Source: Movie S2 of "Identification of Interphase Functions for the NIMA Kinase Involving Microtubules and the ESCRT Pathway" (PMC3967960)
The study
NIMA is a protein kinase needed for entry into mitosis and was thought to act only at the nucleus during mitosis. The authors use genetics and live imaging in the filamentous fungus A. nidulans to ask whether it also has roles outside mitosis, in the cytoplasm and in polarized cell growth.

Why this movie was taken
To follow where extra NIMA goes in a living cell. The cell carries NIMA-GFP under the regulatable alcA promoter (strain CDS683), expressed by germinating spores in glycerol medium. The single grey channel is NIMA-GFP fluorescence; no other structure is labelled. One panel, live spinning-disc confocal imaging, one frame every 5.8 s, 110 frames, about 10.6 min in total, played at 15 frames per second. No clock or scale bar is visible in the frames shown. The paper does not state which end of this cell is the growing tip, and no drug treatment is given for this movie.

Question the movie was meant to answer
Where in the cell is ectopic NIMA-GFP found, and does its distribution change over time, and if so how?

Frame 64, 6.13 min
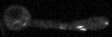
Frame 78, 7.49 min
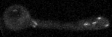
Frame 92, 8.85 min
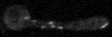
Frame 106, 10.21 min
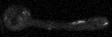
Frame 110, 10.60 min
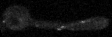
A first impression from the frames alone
One NIMA-GFP focus appears to round the apex and become a spore-ward focus, so some return traffic may be U-turning ends. Frames show: with the rest of the tip nearly empty, one streak lies on the lower flank at 8.75 min, stretches along it at 8.85, sits at the apex at 9.04, is on the opposite apical flank at 9.34 and lies at the upper shoulder at 9.63. The low crowding makes this one of the best sequences in the movie for keeping a single identity. Inference: a growing microtubule end may be deflected round the curved apical cortex and keep growing back toward the spore. That would explain some spore-ward foci without organizing centres in the tipward half, which my summary assumed. NIMA would then not always be released at the apex; some ends would slide past it. Spore-ward streaks also appear just after apical arrivals near 1.17-1.46, 4.67 and 7.29-7.49 min, but crowding leaves those pairings open. Release followed by binding to a different end remains a real alternative.

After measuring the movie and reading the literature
Kinase spot rounds the fungal tip, as published
In one germ tube a bright spot of the kinase NIMA moves along one side, around the tip and back along the other, probably on a growing microtubule end; the source paper shows this very sequence in a figure.

Two limits come first. The test that would settle the mechanism, tubulin imaged together with NIMA-GFP, cannot be run on these movies. And an automatic linker failed to join the event that the eye can follow (0 crossings in Movie S2), so its zero counts, including 0 of 4-9 arrivals in wild type, carry little weight.

The sequence itself is real: one clear event in one cell. A NIMA-GFP focus sits on the lower flank at frame 88, reaches the apex at frames 93-94 and runs back along the upper flank to frame 104, with a position in all 17 frames, no missing frame at the apex and no step above 5.3 px. The tip holds no other focus above threshold until frame 99. Speed is about 7.7 um/min before and 8.2 after, on an estimated scale, near the published comet rate of 9+/-6 um/min. A second event in frames 70-81 is probable but crowded.

Near the apex the peak halves and the focus stalls for about 12 s, which leaves room for a hand-over to another microtubule end. The drop did not repeat in the second event.

Movie S4 argues against hand-over as the usual route. There EB1, a marker of growing ends, is filmed each second in one NIMA-expressing cell, and four foci can be followed by eye round the apex. Two of them pause there and then go on without dimming. In the one wild-type EB1 cell (S5) both flanks run tipward (index 0.99 and 0.92). The paper adds that NIMA-GFP comets need EB1 and microtubules. The best reading is a growing end that bends round the tip. The bent microtubule, and NIMA as the cause, are inferred. Some spore-ward foci arise otherwise: two diverge from the upper shoulder in frames 26-33.

None of this is new. Figure 7A of the source paper is a montage of this same focus, its times matching frames 88 to 102, and says comets move 'to and around the cell tip'. The text gives bidirectional movement near the tip in 82% of cells, Figure 8D shows EB1 rounding the tip, and Figure 9E draws a hairpin microtubule in the nimA7 mutant. Figures 5, 6, S4 and S5 add nothing on this point. The nearest other paper opened reports retrograde EB1-homologue comets from the apical dome in Neurospora, explained by antiparallel nucleation.

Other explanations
Hand-over at the apex (release, then binding to a second spore-ward end), about 12%: for, the halved peak and stall in frames 95-97 and 5.8 s sampling; against, no gap, no second focus detected, similar speed, and 4 EB1 roundings at 1 s in S4. A pause alone does not favour it: EB1 also rests at the apex in S4 (frames 52-54 and about 62-67) before leaving at similar or higher brightness. Motor-driven cargo on another track, about 1%: against, EB1 dependence and growth-like speed. Drift, splice or chance crossing of foci, about 2%: against, stable outline and an otherwise empty tip to frame 98. Antiparallel ends starting near the tip may explain other spore-ward foci (frames 26-33).

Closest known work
PMC3967960 (source, opened): same cell, movie, focus and reading; the only things not found in the passages read are the brightness drop and stall of this one focus. PMC3741187 (opened, passages): Neurospora EB1 homologue MTB-3 comets move retrograde, some from the apical dome; explained by antiparallel nucleation near the apex, with no single comet followed round the tip in the passages read. PMC6216294 (opened for bending terms, a check, nothing found; abstract, a check, on catastrophe at fission yeast cell ends). PMC4154295 (abstract only): mtr1 deletion lengthens microtubule dwell at the tip. PMC8999480 (opened, no match). Nothing is left as new in the finding itself.

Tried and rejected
Automatic linking of outline peaks, two versions: missed the visible S2 event at all thresholds, so its zeros in S2, S5 and S6 are not used as evidence of absence. Flank direction index: S5 wild type 0.99 and 0.92 tipward; S2 0.55 and -0.01; S4 -0.01 and -1.0, where the upper-flank correlation is weak (0.39); it gives direction, not rounding. Summed flux in a 4 px radius was too noisy at the cell edge and even negative once. Brightness halving as a general feature: not repeated. Drift, saturation, repeated frames and a second entering focus: none found.

